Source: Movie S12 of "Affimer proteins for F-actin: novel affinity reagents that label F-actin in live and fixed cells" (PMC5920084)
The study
Affimers are small synthetic non-antibody binding proteins. The authors selected some against F-actin from a phage library and test how they bind actin in vitro, and whether they are useful probes for actin in live cells (as eGFP fusions) and in fixed cells.

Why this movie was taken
To examine how one of them, Affimer 6, reports on actin in live cells. B16 cells co-express eGFP-Affimer 6 and mCherry-actin (mCherry fused to β-actin, reporting actin itself). They were treated with PMA (phorbol ester, 100 ng/ml), which increases protein kinase C activity, before filming (30 min before according to the legend, about 15 min according to the methods). Single merged panel; green is presumably eGFP-Affimer 6 and magenta mCherry-actin, with overlap appearing white, though the colours are not stated for this movie. The printed clock (min:s) runs from 0 to 24:43 over 100 frames, about 15 s apart if evenly spaced. A scale bar is at top right; its length is not confirmed for this movie (2 µm in the paper's other movies).

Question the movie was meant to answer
In a PMA-stimulated cell, how does the distribution of the Affimer compare with that of actin, in different regions and over time?

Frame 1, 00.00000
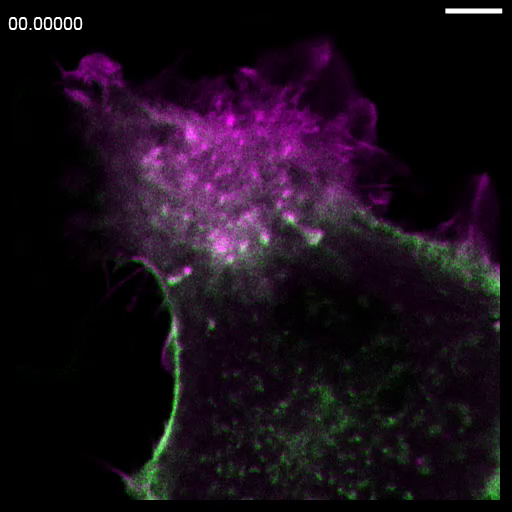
This B16 melanoma cell is spread with a broad ruffling protrusion at its front, and its actin exists as several networks of different age and architecture. In other work, PMA-activated protein kinase C promotes Rac-dependent ruffling, in which Arp2/3 nucleates branched filaments at the membrane. These flow rearward, disassemble or are remodelled, while contractile bundles with myosin II and tropomyosin line the non-protruding edges. mCherry-actin enters all of these networks, and the monomer pool too, whereas Affimer 6 must find and bind filaments already made, so comparing the two tests whether the probe sees every network equally.

Assuming the usual channel assignment, they already differ. Actin dominates the front: the ruffles, thin sheets and spikes carry almost no Affimer. Behind them the two mix, and bright actin foci toward the base of the protrusion also carry Affimer, some with it offset toward the cell body. The smooth, concave side edge, whose shape suggests a cable under tension, is Affimer-rich, as is the opposite flank. Small Affimer puncta with little actin signal dot the cell body; they could be sparse cortical actin, vesicles or probe aggregates.

Affimer 6 probably favours older, more stable filaments, or binds too slowly to load onto fast-turning ones. One frame cannot separate these.

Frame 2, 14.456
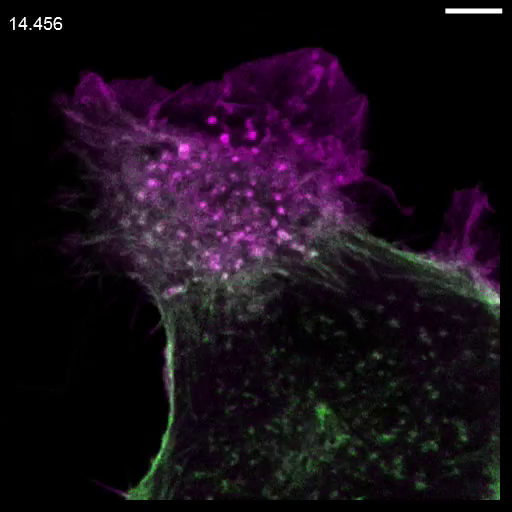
The cell shows the same division of labour between its actin networks as its structures come into sharper view. Within about 15 seconds the ruffles and spikes give way to broad, folded sheets with little net advance. Assembly balanced by rearward flow and folding would do this, but protrusion, bundles and puncta all sharpen together, so a focus shift probably accounts for part of the change. These sheets carry almost no Affimer 6; filaments turning over faster than the probe binds would explain that, and so would an architecture it binds poorly.

Behind them, actin now stands out as many compact foci. Those nearest the front are nearly Affimer-free, while many toward the side are mixed; some at the base remain actin-rich, so position alone does not set the ratio. They could be podosome-like cores or actin around vesicles.

Affimer-bearing bundles now appear across the protrusion's base and along the flank, probably contractile arcs. So short an interval favours refocusing over new assembly. The concave edge remains Affimer-rich, supporting a preference for bundled, longer-lived actin.

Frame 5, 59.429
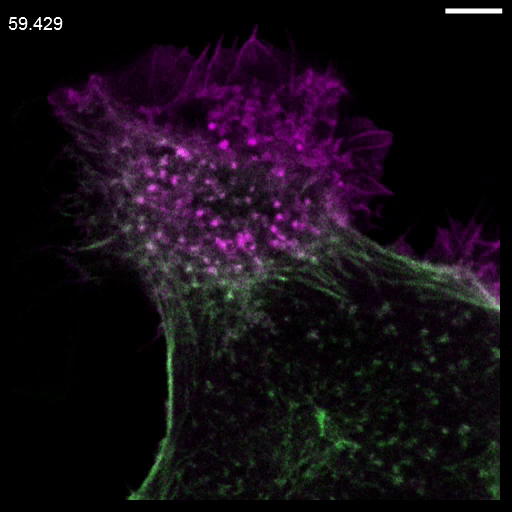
The cell remodels its front within 45 seconds while holding the actin structures behind it almost still.

The smooth sheet buckles and folds back on one side, leaving a crumpled actin meshwork behind a margin now ribbed with spikes, while new pointed lobes spread beside it. Rapid branched assembly with local bundling probably drives this. None of it visibly gains Affimer.

Several actin foci just behind the front stay in place and Affimer-poor throughout, so a structure's persistence alone does not recruit the probe; their filaments may still turn over within seconds, as in podosome cores elsewhere. Near the base, one cluster loosens into small rings, perhaps actin around vesicles or a podosome rosette. Basal and flank bundles and the concave edge keep their Affimer, still favouring a preference for bundled filaments.

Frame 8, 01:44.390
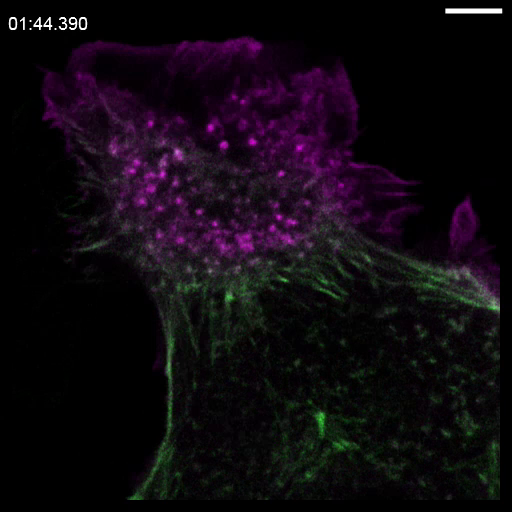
The cell is dismantling one generation of its leading-edge actin while building the next, all within 45 seconds. The spiked margin shortens, and a new sheet spreads in its place with a thick, folded actin rim and a sparse zone behind it. The crumpled meshwork thins over the same period, probably as filaments disassemble and supply monomer for new growth, though ruffles leaving the focal plane would look similar. On the flank, pointed lobes first merge into a sheet and then draw out into spikes, while a nearby spiky fan narrows to one leaf-shaped lobe.

No new sheet, rim or spike visibly gains Affimer 6. That fits filaments too short-lived for the probe to load, but an architecture it binds poorly remains possible. Several front foci still hold their places, Affimer-poor, while the basal rings merge back into an irregular cluster.

Affimer-rich bundles at the base stay anchored and look sharper, as the concave edge and the probe haze over the protrusion dim. A small focus shift toward the substrate could explain all three, so this is not evidence of probe moving between networks.

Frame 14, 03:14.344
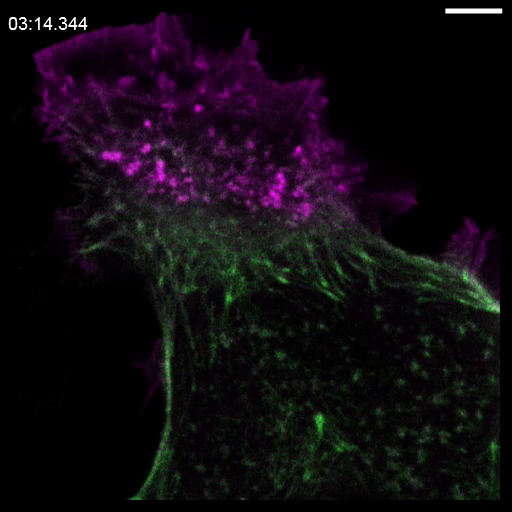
The cell is reorganising its actin foci and, for the first time, the base of the protrusion changes hands between networks. The scattered foci there clear from the centre by about 02:45. One group briefly forms a rosette-like ring, then compacts within 15 seconds into brighter clumps lying nearer the front. Near the front, individual foci fade in place while a new one appears and persists for about a minute, so the forward shift probably reflects local disassembly and regrowth as much as movement. Phorbol esters induce podosomes in smooth muscle cells (PMC4364673), so these could be similar, though they could still be vesicle-associated actin.

In the vacated zone, Affimer 6 signal more than doubles as an extended haze and fine mesh while actin falls by about 40%. Lamellar filaments may be spreading forward, or probe may be loading filaments already there. Focus alone does not easily explain opposite changes while the bundles behind stay sharp and in place.

At the front, one corner extends while a flank lobe swells and then collapses to a spike, all still Affimer-poor. Nor do the clumps recruit the probe, so dense actin alone is insufficient.

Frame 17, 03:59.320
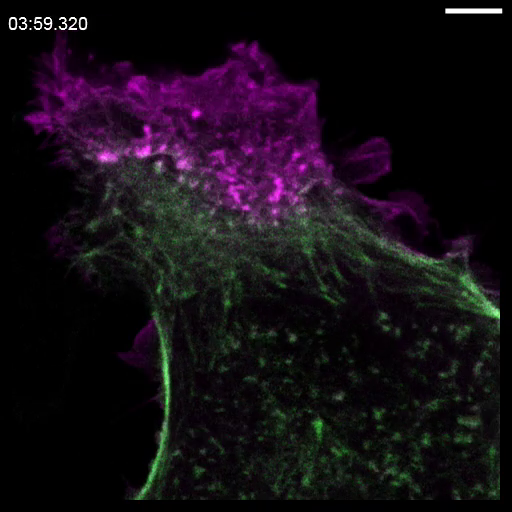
The cell collapses part of its front while the Affimer-rich network fills in behind the foci. The smooth corner sheet fades and crumples, mostly in the last 15 seconds, into a set-back mesh with spikes, probably because assembly no longer matches rearward flow and disassembly; lifting out of focus could add to this. A ribbed lobe swells on the flank meanwhile, so protrusion is regulated locally. Neither process recruits Affimer 6.

On the side nearer the concave edge, the rearmost foci disappear and the Affimer mesh extends up to the survivors. One focus there changes from actin-dominated to mixed, then Affimer-rich with weak actin, beside a widening dark gap that may be a vesicle. Probe may be binding its remaining filaments, or Affimer-bearing mesh may be replacing them. This qualifies my earlier claim that foci do not recruit the probe. Yet one long-lived focus near the front stays Affimer-poor, so age alone still fails; network identity or turnover fits better. Basal bundles dim as the haze spreads, so focus may contribute.

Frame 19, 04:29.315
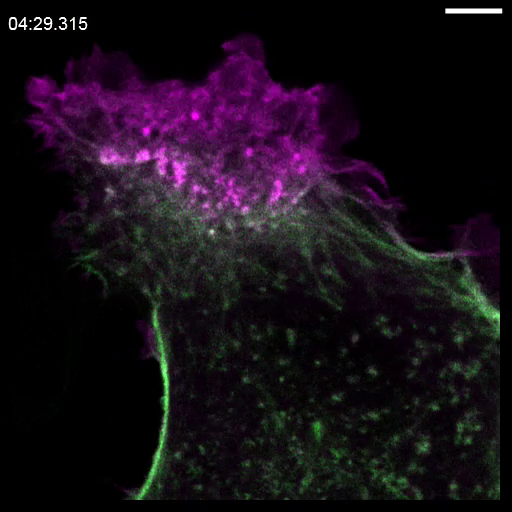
The cell is rebuilding actin foci where the Affimer-rich network had just advanced. On the side nearer the concave edge, the dark gap narrows within 15 seconds and actin-rich clumps form beside it, then draw out into short chains. The focus that had looked Affimer-rich regains strong actin signal, so its earlier change was not lasting maturation and is weak evidence that foci recruit the probe. Local nucleation probably resumed there, outpacing probe binding, though structures may have entered the focal plane. The haze behind keeps its Affimer while its actin rises by about half, so actin is added to that zone rather than probe being lost. Basal bundles blur as the concave edge brightens, which suggests focus rising from the substrate.

At the front, a central lobe pushes forward and faint new sheets spread at both corners, all Affimer-poor, as are the persistent front foci.

On the opposite flank, lobes fold and withdraw while the edge between them becomes a smooth inward arc carrying both actin and Affimer. Its shape suggests tension, probably from a bundle pulling between adhesions, and again links the probe to bundled, non-protruding edges.

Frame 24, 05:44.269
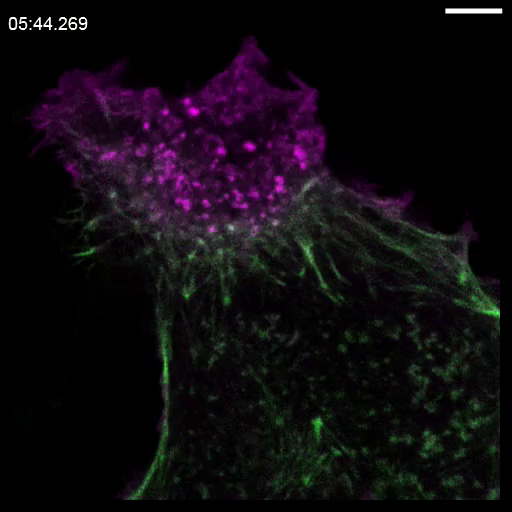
The cell spreads its clumped actin foci into a looser field, while its Affimer-rich bundles come into view beneath and behind them. The chains near the base break up over about a minute into separate foci, probably by local disassembly and renewed nucleation, and a dark gap opens among them by about 05:14. It could be a vesicle or an actin-poor patch. Most foci remain Affimer-poor, including a long-lived one near the front, yet a few at the boundary carry both signals throughout, so neighbourhood influences probe content.

In the last 15 seconds, the diffuse actin and Affimer haze drops, the concave edge thins, and basal bundles with bright Affimer ends sharpen. The separable foci in the centre rise from about 40 to 64 in the same step. Such a sudden, widespread change suggests focus moving toward the substrate, revealing foci and probably adhesion-anchored bundles already present rather than new assembly.

The central lobe narrows to a point, still Affimer-poor, but faint mixed strands now show within one front corner. The flank's inward arc fills in as actin-rich lobes swell and withdraw, leaving Affimer-bearing fibres near a straighter edge; that arc was therefore transient.

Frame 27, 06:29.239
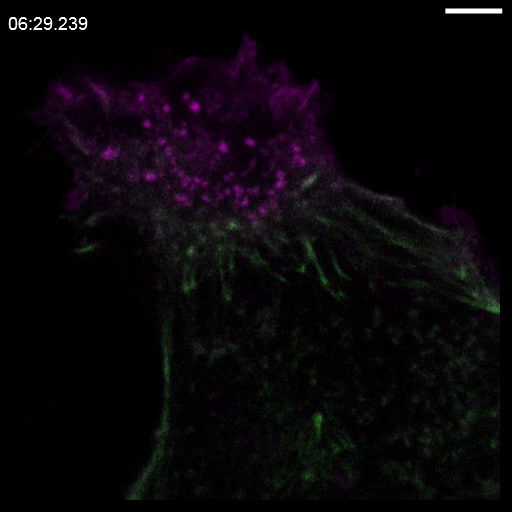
The cell spreads new actin sheets into the gap in its front while many of its foci hold their places. By 05:59 a lobe widens beside the central point, and by 06:29 a faint, thin-rimmed sheet bridges toward the neighbouring corner, as the central lobe itself shrinks to a spike. Local branched assembly probably drives this, and the new sheet still carries almost no Affimer 6.

On the opposite flank, small actin lobes withdraw from one stretch, leaving a smooth edge with both signals, while another lobe swells farther along. Protrusion there again alternates with Affimer-bearing bundled edge.

Several front foci persist, Affimer-poor, whereas those toward the side thin out. Both markers dim almost everywhere, including in stationary bundles and the cell-body puncta, so focus drift or bleaching is likelier than wholesale disassembly. The surviving contrast is more informative: basal bundles and a short bar beside the foci keep their positions and Affimer, consistent with stable, perhaps adhesion-anchored filaments.

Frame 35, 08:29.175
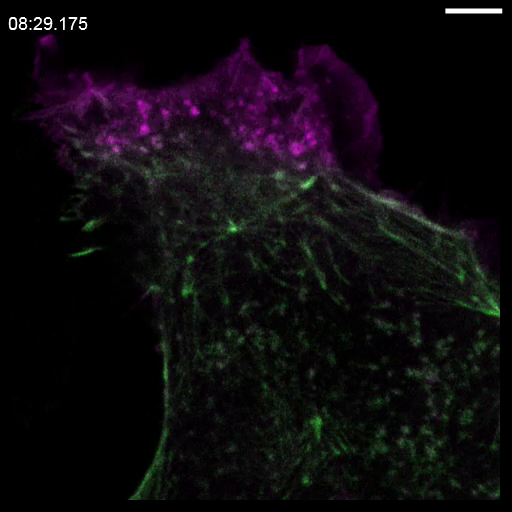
The cell replaces its rear field of actin foci with an Affimer-rich network. The rearmost foci fade from about 06:44 and are mostly gone by 07:29, as a fine Affimer mesh fills the vacated zone. Two central foci hold still until 07:44, then vanish by 08:14 while a dense cluster forms toward the flank, so local disassembly and regrowth explain this better than the field sliding forward. A few boundary foci become mixed, whereas a stationary pair near the front stays Affimer-poor.

Fibres now link a bright, star-like node to the bar near the flank, probably contractile bundles joining adhesions. Their outline appears before both markers brighten broadly by 08:14, so refocusing sharpens the network but does not fully explain it. That recovery makes focus likelier than bleaching for the earlier dimming.

At the front, one corner sheet spreads and retracts within about a minute; another emerges within the last 15 seconds. Both stay Affimer-poor, again separating rapid protrusive assembly from probe-binding networks.

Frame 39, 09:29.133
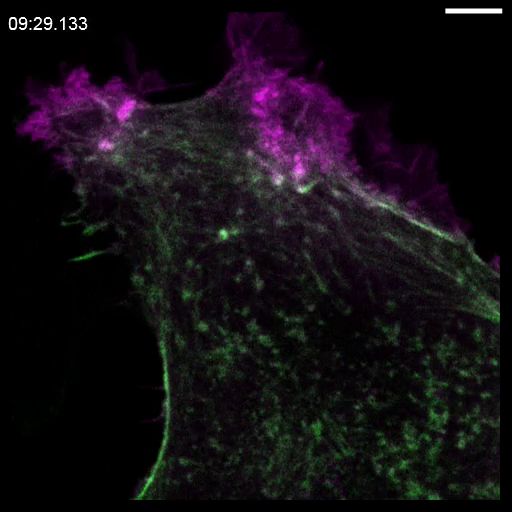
The cell converts the middle of its front from protrusive to probably contractile actin, leaving ruffling to the two corners. The foci between the corners are largely lost by 08:59, and a fine mesh carrying both markers spreads up to the margin. By 09:14 that margin has drawn back into a smooth inward arc with fibres running roughly parallel to it, probably because filaments there are being bundled under tension once branched assembly stops. One Affimer-poor front focus turns faintly mixed between 08:44 and 08:59, then fades. Probe may load its last filaments, or mesh may replace them. Affimer 6 therefore follows the type of network, not distance from the edge.

At the corners, actin condenses into dense clumps and crumpled ruffles, while new sheets spread beyond the flank's Affimer-rich edge bundle. All remain Affimer-poor.

The star-like node rounds into a compact spot that briefly gains actin, perhaps as its fibres disassemble or detach. Focus may contribute, since other basal fibres blur as cell-body puncta become more prominent.

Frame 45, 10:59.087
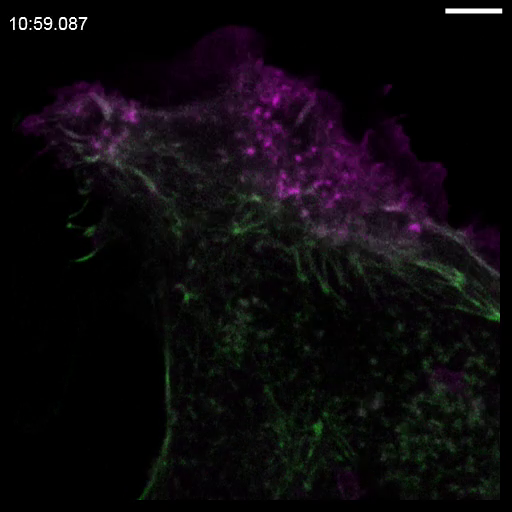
The cell spreads its actin-rich network along the flank at the expense of an Affimer-bearing bundled edge. Between 09:44 and 10:29 the dense corner clumps resolve into separate foci, and Affimer-poor meshwork extends over the front end of the edge bundle. Renewed branched assembly probably overruns or replaces the bundle, so the conversion seen earlier can reverse. The bright Affimer bar among the foci holds until about 10:29, then fades as actin foci persist around it. A second, mixed bar stays put inside the Affimer-poor field, so the probe can reach this region; poor access alone cannot explain its exclusion.

Behind the foci, short Affimer-rich bundles sharpen and the star-like node reappears with its fibres, so they had probably left focus rather than disassembled, as I suggested. The late dimming of the concave edge also fits focus moving toward the substrate.

Beyond one end of the inward arc, an Affimer-poor sheet spreads beside the central lobe at 09:44 and collapses within 15 seconds; by 10:59 another faint one reaches beyond the arc, so its quiescence was temporary. Small actin-rich patches also appear in the cell body, perhaps local ventral assembly.

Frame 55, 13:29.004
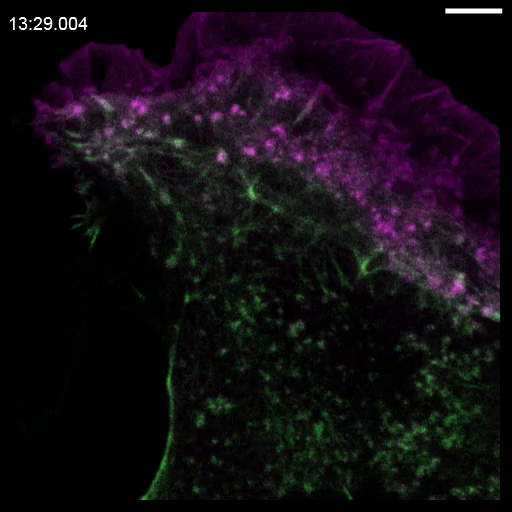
The cell switches its flank to sustained protrusion, and its Affimer-binding network later becomes visible behind the new sheet. By 11:29 a broad, smooth-edged sheet has replaced the ragged lobes; it then extends along the front, and by 13:29 is crossed by ribs and folds. Branched assembly probably drives the spreading, with buckling or bundling once it outpaces adhesion. Beyond the inward arc, protrusion takes several attempts: small lobes come and go, a wide sheet at 12:29 is gone 15 seconds later, and a lobe regrown from 12:59 spreads through the last 30 seconds, so that contractile edge becomes interior. All these sheets stay Affimer-poor even as they brighten.

Behind them, formerly actin-dominated meshwork now carries an Affimer haze that stops near the sheets' base. Both markers brighten broadly, so focus may contribute, but the boundary still separates two networks. The mixed bar holds its place throughout, probably anchored by adhesion.

Foci clear from the central base, where Affimer fibres and a star-like node appear, while actin clumps overrun the flank bundles. New foci line the old arc, several mixed, so focus identity alone does not exclude the probe.

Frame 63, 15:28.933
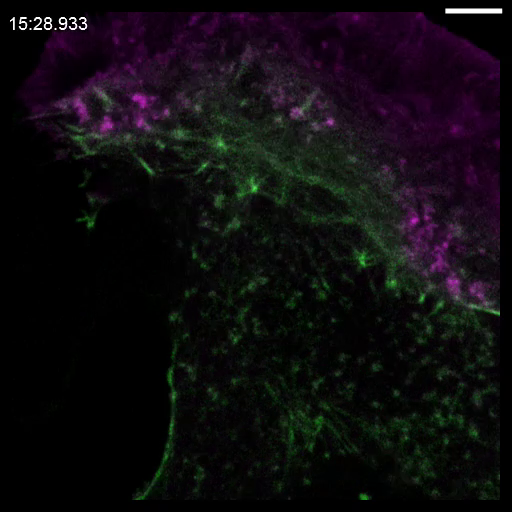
The cell clears the central part of its actin-foci field and fills it with an Affimer-rich network of fibres curving along the base of the protrusion. The central foci first crowd into a bright cluster, then thin from about 14:30 and are almost gone by 15:14, leaving actin-rich groups at both ends. Mesh and arcs appear mainly after 14:44, probably as residual and lamellar filaments are bundled under tension. Fibres also emerge beneath the cell body while the sheets dim, so focus moving toward the substrate may contribute, but it would not explain foci surviving on either side. One focus at the boundary gives way to an Affimer-rich, star-like node at nearly the same spot, through either probe loading or replacement.

Ahead, the ribbed sheet loses its folds and advances, while the opposite corner spreads into the former notch. Both remain Affimer-poor, although the mixed bar stays put just behind them. Sustained protrusion and Affimer-rich consolidation therefore proceed side by side, again favouring network type or turnover over position.

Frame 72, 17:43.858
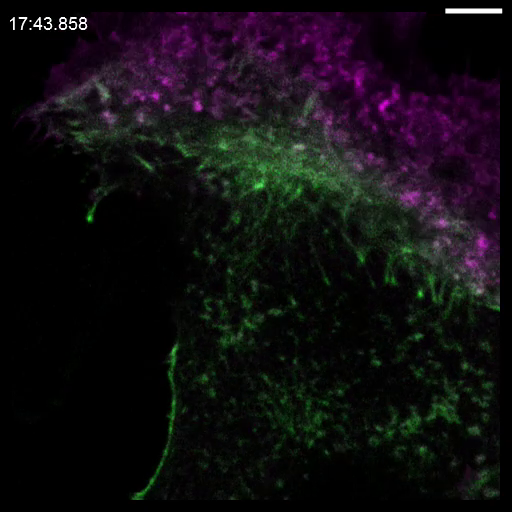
The cell reverses its central clearing, regrowing actin foci there before the Affimer-binding network takes the zone back. From 15:43 foci appear around the mixed bar and spread toward the base while the Affimer mesh fades; by about 17:00 they join the thinned flank group in a belt, probably through local nucleation. Within the last 45 seconds an Affimer-rich band intensifies in and behind the rear of this belt, enclosing one mixed focus. Cell-body puncta and the concave edge brighten too, so focus contributes. Yet Affimer roughly triples in this zone while its actin rises by only about a sixth, which suggests real probe loading or replacement of one network by the other. The central consolidation I described was therefore one phase of a cycle.

Ahead, the smooth sheets crumple into dense meshwork as one side withdraws, probably because rearward flow and folding outpace assembly. One actin clump there brightens and persists from about 17:00 without Affimer, again showing that dense actin alone does not recruit it. Affimer-rich fibres trailing from the nearly stationary flank nodes suggest tension on anchored bundles.

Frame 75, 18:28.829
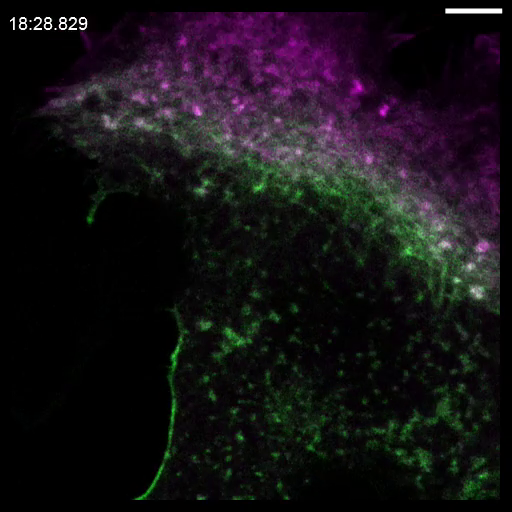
The cell narrows its Affimer-rich band and replaces its forward half with a network carrying both markers. The band first consolidates into fibres parallel to the base, probably arcs under tension. From about 18:13 its front edge retreats as mixed meshwork fills in: actin there rises by about half while Affimer hardly changes. The band's mesh fills the darker gap toward the far side. A bright Affimer node at its rear stays put, so local turnover or new assembly explains this better than wholesale sliding.

The long-lived mixed bar blurs by 17:58 and is gone by 18:13. A similar bar at the corner and the flank nodes fade over the same period, so focus rising above the substrate explains its loss more simply than disassembly.

Foci toward both ends become more mixed, through probe loading or overlying haze. Late blurring of basal fibres, with a longer visible concave edge, also suggests focus rising. Ahead, crumpled actin smooths and the flank corner withdraws; a shrinking actin clump stays Affimer-poor.

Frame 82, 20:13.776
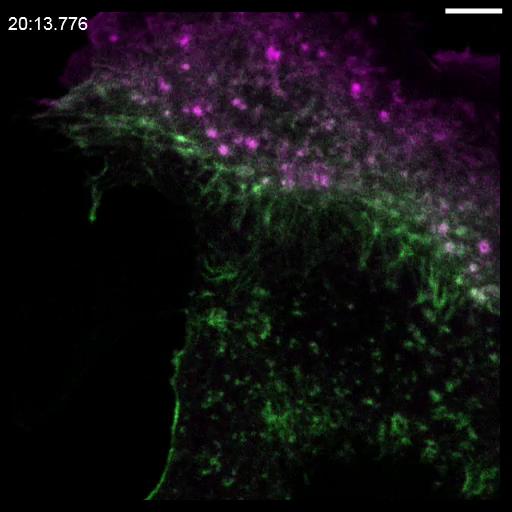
The cell bundles the Affimer-binding network along the base of its protrusion while a looser mixed network spreads forward. By about 19:28 a haze with both markers extends through formerly actin-dominated sheet. Several foci inside it hold their places and stand out as Affimer-poor as the haze later thins, so a surrounding pool of probe has not been enough to load them, and probe access is unlikely to be limiting.

From about 19:43 the flank's mesh condenses into Affimer-rich bundles along the edge, probably under tension, and fibres splay rearward under the cell body. The sharper fibres, fading upper concave edge and mesh-like cell-body signal suggest focus moving toward the substrate, so not all are new. In the last 30 seconds actin-rich foci emerge at the central boundary where mixed mesh had been. Actin there holds nearly steady as Affimer falls by about a third, so existing actin is probably gathered or regrown into foci as probe-bearing filaments are lost.

Ahead, a new Affimer-poor sheet spreads at the flank corner. The clump I called shrinking has persisted, still Affimer-poor.

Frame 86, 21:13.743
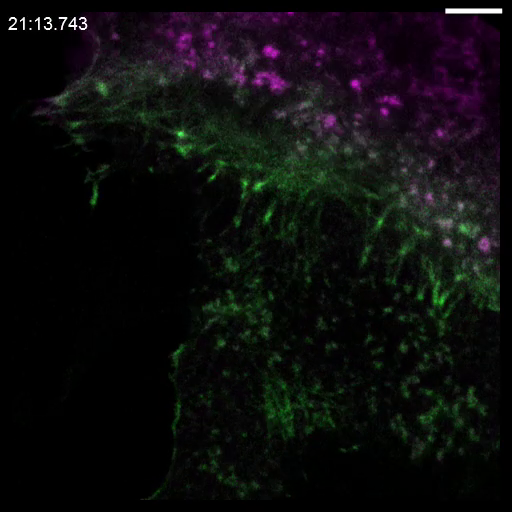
The cell dismantles the rear of its actin-foci field again and lets an Affimer-rich mesh take the space, mostly within 30 seconds. The newly formed central foci are lost by 20:28. Nearby, two actin-rich foci turn mixed almost in place, then disappear into the mesh by 20:43. Between 20:13 and 20:43 actin in the central zone halves while Affimer rises by about 40%; focus alone does not easily explain this, since basal bundles sharpen throughout. Affimer 6 may load filaments as their turnover slows, or mesh may replace them, so exclusion from foci probably depends on their dynamic state. Two front foci and a ring-like focus at the far boundary remain actin-rich.

The mesh spreads forward and thins after 20:43, leaving a gap poor in both markers behind newly clustered actin clumps. Radial bundles keep their positions, probably adhesion-anchored; their sharpening as the concave edge dims suggests some focus shift. The corner bar and flank nodes sharpen again too, but the mixed bar does not reappear, so it probably did disassemble while out of view.

The flank sheet withdraws to an inward arc lined by mixed fibres, probably under tension, while Affimer-poor ruffles fill the opposite notch.

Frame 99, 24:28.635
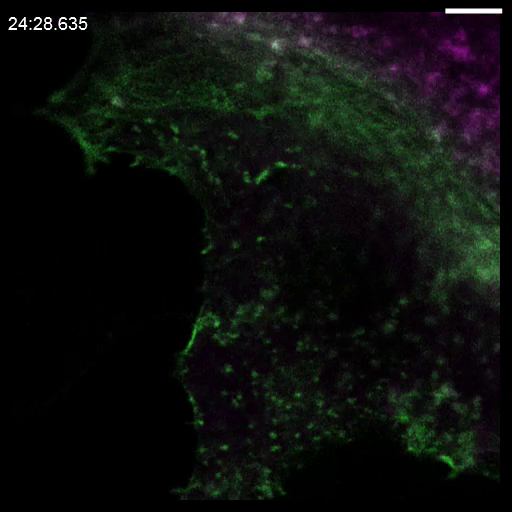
The cell converts most of its remaining actin foci and front meshwork into an Affimer-binding network, leaving actin-dominated ruffles mainly at the far corner. Between 21:13 and 22:13 the Affimer-rich mesh spreads forward and a front focus turns mixed. The ring-like boundary focus switches in place in a single 15-second step, from 21:58 to 22:13: its actin falls by about 40% as Affimer rises by about 40%. The basal bundles are still visible then, and a focus shift would not readily push the two markers of one ring in opposite directions. Probe may be loading filaments as their turnover slows, or Affimer-bearing mesh may be replacing the core. Most foci are lost by 22:58. From 23:13 actin returns to the ring's site, making a mixed ring with a second focus beside it that lasts to 24:13 and then dissolves into Affimer haze, so the switch is reversible.

After 22:13 the radial bundles vanish together as a longer concave edge appears, so focus probably rose above the adhesions rather than the bundles disassembling.

By 24:28 fine arcs run parallel to the front, mixed at the forward border and Affimer-rich behind, suggesting lamellar filaments compacting under tension. The surviving ruffles still carry little Affimer 6, which therefore under-reports the most dynamic actin.

